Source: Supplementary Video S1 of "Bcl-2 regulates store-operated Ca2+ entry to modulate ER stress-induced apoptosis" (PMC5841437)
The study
The authors make stable MDCK (dog kidney) cell lines that overexpress an empty vector, wild-type Bcl-2, or a Bcl-2 mutant with three amino acids changed to alanine (WGR to AAA, residues 144-146, in the α5-helix of the BH1 domain). They test how Bcl-2 affects calcium handling and cell death under endoplasmic reticulum (ER) stress.

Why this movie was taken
It follows cytosolic calcium in mutant-expressing cells before and after thapsigargin (TG), a drug that blocks the SERCA pump that loads calcium into the ER. The cells express cameleon, a FRET-based calcium indicator. Only ECFP is excited (440 nm); the two panels show ECFP emission (cyan, left) and EYFP emission (yellow, right) of the same field. More calcium means more FRET, so the EYFP/ECFP ratio reports calcium. Live confocal imaging in 2 mM calcium buffer, one frame every 1.5 s for 140 frames (about 3.5 min); TG is added at 30 s, around frame 20. No clock or scale bar is printed.

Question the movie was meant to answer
Does cytosolic calcium, read from the ECFP and EYFP signals, change after TG in cells expressing mutant Bcl-2, and if so, when and for how long?

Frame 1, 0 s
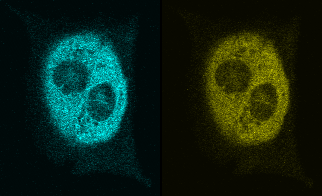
The cells are resting before TG, with SERCA pumps in the ER membrane presumably still balancing a steady calcium leak out of the store. In a healthy epithelial cell, this uptake, together with export across the plasma membrane, keeps cytosolic calcium near 100 nM while the ER holds hundreds of micromolar. TG will block the pump and expose the leak. Cytosolic calcium should then rise if the store is well filled, and the depleted ER can open store-operated channels that admit calcium from the 2 mM bath. Bcl-2 is reported in other cells to alter ER calcium content or release, so the size and duration of any rise will show how cells carrying the α5-helix mutant handle calcium.

Cameleon fills a thick, rounded mass and thins out into flat, pointed lamellae, as expected of a soluble cytosolic sensor. Two large ovals largely exclude it and are probably nuclei, each in its own cell: a thin seam runs between them from end to end of the mass, and cytoplasm on the lower-nucleus side is roughly 15% brighter than on the other. This is therefore probably a pair of tightly joined cells, perhaps sisters. Bright streaks in the lower nucleus may be folds of its envelope, and the small gaps nearby are probably organelles. ECFP is stronger than EYFP throughout, consistent with low FRET and resting calcium, though without calibration only later changes in their ratio will be informative.

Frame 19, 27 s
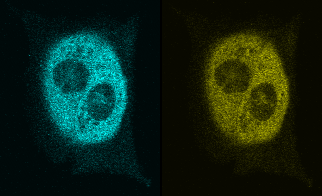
Both cells hold their calcium steady through the last seconds before TG. The EYFP/ECFP ratio stays within about 2% of its mean in both, with no opposite shift, so neither produces a spontaneous spike or wave large enough to detect. This stability is probably dynamic: SERCA returns calcium as fast as it leaks from the ER, while plasma-membrane pumps export what enters from the bath. It doesn't show how full the store is, because a well-filled ER and a partly depleted one can both sit in balance at similar cytosolic calcium.

The two cells also rest at nearly the same ratio, so their difference in brightness reflects how much sensor lies in the optical section more than how much calcium they hold. The small cameleon-free gaps beside the lower nucleus keep almost the same arrangement, so these organelles are shifting only slowly. Both nuclei still exclude most of the sensor and the lamellae stay spread. A later, sustained opposite change in ECFP and EYFP could therefore be judged against a quiet baseline.

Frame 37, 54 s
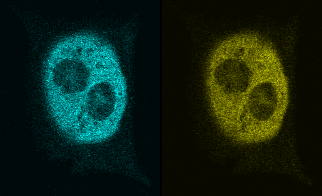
Cytosolic calcium begins to rise in both cells, starting at about 45-48 s, roughly 15-18 s after TG. By 54 s ECFP has dimmed by about 9% while EYFP has brightened by about 4%, the opposite shift expected when calcium-bound cameleon folds and transfers more energy. Bleaching or focus drift would tend to dim both or move them together. The ratio doesn't move in the first 10 s after addition, then climbs in every successive frame from 45 s.

The delay fits a drug that must mix, enter the cell and block SERCA before the ER leak outruns export. The onset is nearly simultaneous in the two cells, as expected of leak from an ER spread through each cytoplasm, with at most a slight lead in the cell holding the lower nucleus. Calcium entry from the bath may already contribute, and this recording can't separate it from release. Neither cell blebs and both nuclei stay intact, so the response so far is in signalling, without visible damage.

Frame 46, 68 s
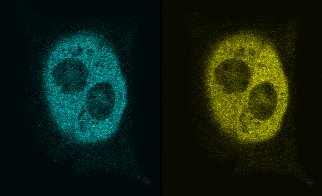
Calcium is now clearly rising in both cells, but the cell holding the lower nucleus is ahead of its partner. ECFP falls in every frame over these 14 s while EYFP brightens, and by 68 s the ratio has gone nearly half-way to high FRET in the leading cell but less than a third of the way in the other. The difference appears as a sharp step at the seam. Such a step supports two separate cytoplasms, because calcium differences inside one cell would smooth out by diffusion.

The rise is also uneven within each cell. At about 63-67 s, cameleon switches abruptly to high FRET in each cell's pointed upper lamella, before the adjoining thick cell body, and the leading cell is higher at its upper end than its lower end. Slow ER leak exposed by SERCA block could explain the first, gradual climb. The abrupt change in thin lamellae suggests an added process, probably calcium-triggered release from the ER or entry across membrane that encloses little cytoplasm. Uneven drug arrival could also contribute. Neither cell blebs and both nuclei remain intact.

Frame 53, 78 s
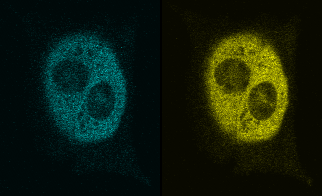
Calcium completes most of its climb in these 10 s, spreading down both cells from their upper ends, and by 78 s it is already slowing. ECFP falls and EYFP brightens without a pause, most steeply at about 72-73 s, and about 90% of the rise is over by 78 s. In the leading cell, the steepest rise passes from the upper lamella at about 64 s to the lower end only by 76-78 s. Its partner rises later but faster, steepest at about 73 s, with a smaller lag between its ends. It has overtaken the leading cell by 78 s.

This graded spread suggests that calcium entering or released in one region triggers more release or entry next to it, on top of the general ER leak. Calcium sensitising IP3 receptors and store-operated entry are both possible, as is drug reaching one end first. In HEK-293 cells only about 6% depletion of ER calcium is enough for the TG upstroke (PMC10083721), so even a steep rise needn't mean the store is empty. Cameleon's cooperative binding could sharpen the rise, but can't by itself create different timing in neighbouring regions.

Both nuclei stay intact and neither cell blebs, so this larger calcium load causes no visible damage so far.

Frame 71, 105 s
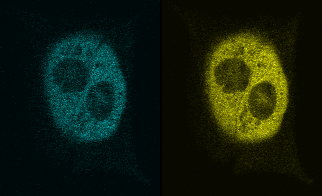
Calcium reaches its peak in both cells and then eases slightly, staying high up to 75 s after TG. The ratio peaks at about 84-90 s, nearly three times its resting value. By 105 s EYFP has dimmed by about 2% while ECFP has regained about 2%, a small opposite shift that gives back roughly 7% of the rise. The cell that lagged on the way up peaks a little earlier and higher than its partner, then settles to the same level, so the early differences between and within the cells have largely levelled out.

Calcium supply to the cytosol and removal from it are probably near balance again, at a higher level. The slight easing fits an ER leak that weakens as the store empties while plasma-membrane pumps speed up at high calcium, though EYFP bleaching could mimic it by freeing ECFP. Continuing leak and probably store-operated entry from the 2 mM bath keep calcium up, and cameleon nearing saturation could flatten the top.

The outline of the pair in the optical section is about 5% smaller than at rest, which may be slight rounding or a shift in focus. Neither cell blebs, and both nuclei still exclude the sensor.

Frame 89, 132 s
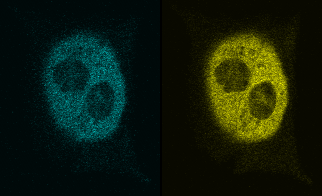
Both cells keep their cytosolic calcium high, now about 100 s after TG, with no further recovery. ECFP stays low and EYFP stays bright from 105 s to 132 s, and the ratio is essentially unchanged at about 1.8 in each cell. The easing that followed the peak has therefore levelled off into a plateau.

In HEK-293 cells, TG without external calcium gives a transient that decays as the plasma membrane clears calcium, whereas 1 mM or more outside gives long plateaus (PMC10083721). Here, with 2 mM calcium outside, store-operated entry is probably taking over more of the supply, though continuing ER leak could still contribute this early. A sensor near saturation could also hide modest changes.

The two cells sit at matching levels despite their different rise times, as expected if each has reached a similar balance of entry and export. The organelle gaps beside the lower nucleus keep their contrast and shift only slowly. Both nuclei stay intact, without blebbing.

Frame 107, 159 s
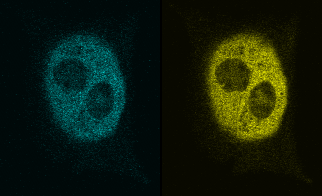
Both cells still hold their cytosolic calcium high, now about 130 s after TG. EYFP stays bright and ECFP low throughout both cell bodies. EYFP loses about 3% over this interval and ECFP about 1%, and two signals falling together point to bleaching or a shift in the optical section more than to calcium recovery. The plateau has therefore lasted at least 54 s, with no visible oscillations or new waves.

A plateau this long makes continuing supply more likely than one brief release, because plasma-membrane pumps would be expected to lower calcium once the ER leak dwindled. Store-operated entry is probably sustaining it, but slow ER leak, weak export or a sensor near saturation remain possible without a calcium-free comparison. Nor can persistence be credited to the Bcl-2 mutation without the wild-type and vector cells.

The pair's outline in the optical section is now about 8% smaller than at rest, and both nuclei have narrowed too while their centres stay almost the same distance apart. That fits a change in the plane being imaged better than uniform shrinkage, though mild rounding is possible. Neither cell blebs; any death response to ER stress would probably need far longer.

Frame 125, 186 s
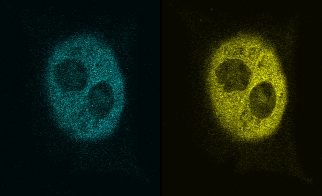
Both cells still keep their cytosolic calcium high, now about 156 s after TG. EYFP dims by about 2% toward 186 s, but ECFP shows no matching gain, so cameleon gives no firm sign of leaving its high-FRET state. A small loss in EYFP alone could come from bleaching or a focus shift as easily as from a slow fall in calcium. The plateau has now lasted about 80 s without visible oscillations or waves.

With SERCA blocked, the cells can't readily refill their ER, so recovery would depend mainly on plasma-membrane export and mitochondrial buffering. Continuing entry from the bath is probably offsetting both, though this recording still can't exclude residual ER leak.

The cameleon-free gaps above the upper nucleus are no more prominent than before, so there is no sign of new vacuoles. The outlines of the cells and nuclei continue to narrow slightly in the optical section, probably from focus drift or mild rounding. Neither cell blebs and both nuclei remain intact, so the sustained load has caused no overt damage.

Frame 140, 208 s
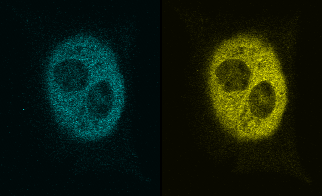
Both cells end the recording with their cytosolic calcium still high, about 178 s after TG. ECFP and EYFP drift down together by about 1% from 186 s to 208 s, with no lasting opposite shift, so the slight EYFP dimming noted at 186 s has not developed into a recovery. In these mutant-expressing cells, calcium therefore began to rise about 15-18 s after TG, spread from the upper ends between about 63 s and 78 s, peaked at 84-90 s, eased slightly, and then stayed high for at least 100 s. The final ratio is about 13% of the rise below its peak, an upper limit on recovery because bleaching may account for part of it.

The cells probably still balance plasma-membrane export against store-operated entry and any remaining ER leak, though a sensor near saturation could hide a slow drift. How the mutation shapes this response needs the vector and wild-type cells.

The organelle gaps keep much of their arrangement, with no progressive vacuolation. The pair and both nuclei now look about 10% smaller in section than at rest, so mild rounding can't be excluded, but the nuclei remain intact and no blebbing occurs within this time.

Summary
Two joined mutant-expressing MDCK cells, each with one nucleus, keep resting cytosolic calcium low by balancing ER leak and entry from the bath against SERCA uptake and plasma-membrane export. Cameleon reports this balance: calcium binding raises FRET, dimming ECFP and brightening EYFP. The two signals hold steady before TG and for about 15 s after it. They begin shifting in opposite directions at about 45-48 s in both cells. One cell then leads, with a sharp step at the seam between them, and the steep phase appears first in the pointed upper lamellae at about 63-67 s and reaches the lower ends by about 78 s. Calcium peaks at 84-90 s, eases by roughly 7% of the rise by 105 s, and stays high to 208 s without oscillations or firm recovery.

The simplest account is that blocked SERCA exposed the ER leak, then local calcium-triggered release or entry spread and steepened the rise, and store-operated entry from 2 mM calcium probably sustained the plateau. None of these sources was isolated. Both nuclei stayed intact and no blebbing appeared, so the load caused no overt death response within about 178 s of TG.

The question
Yes: cytosolic calcium rises after TG in these mutant-expressing cells. It starts about 15-18 s after addition, climbs most steeply at about 72-73 s averaged over the pair, peaks at 84-90 s, and stays high to the end of recording. The frames at 0 and 27 s show the baseline, 54 s the early rise, 68 s the lead of one cell, and 105, 159 and 208 s the plateau. The uncalibrated EYFP/ECFP ratio goes from about 0.65 to 1.9 at its peak and about 1.7 at the end.

The movie answers clearly for direction and timing, but only partly for duration, because recording stops before recovery. Calcium amplitude is uncalibrated, and sensor saturation or EYFP bleaching could hide or mimic slow changes. One pair of cells without vector or wild-type comparisons can't show what the mutation does.

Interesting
First, the neighbours respond out of step. One reaches half its rise about 3 s before the other, yet the later cell climbs faster and peaks higher. The sharp step at the seam makes free calcium exchange between them unlikely. Differences in store filling, drug access or entry could explain the lag. I'm confident of the lag and fairly confident of two cells. Membrane staining, gap-junction block and many pairs from all three lines would test this.

Second, the steep phase starts in thin lamellae and spreads over about 13 s along the leading cell. Calcium-triggered ER release, store-operated entry where surface is large for the volume, or drug arriving from one side could do this. Confidence is high for the spread and low for its cause. Calcium-free medium, an Orai blocker, an IP3-receptor inhibitor and reversed flow would separate these.

Third, the pair and both nuclei appear about 10% smaller in section by the end, starting near TG addition. Nuclear centres stay almost the same distance apart, which favours focus drift or rounding over uniform shrinkage. Confidence in real volume loss is low; z-stacks with a volume marker and vehicle controls would test it.

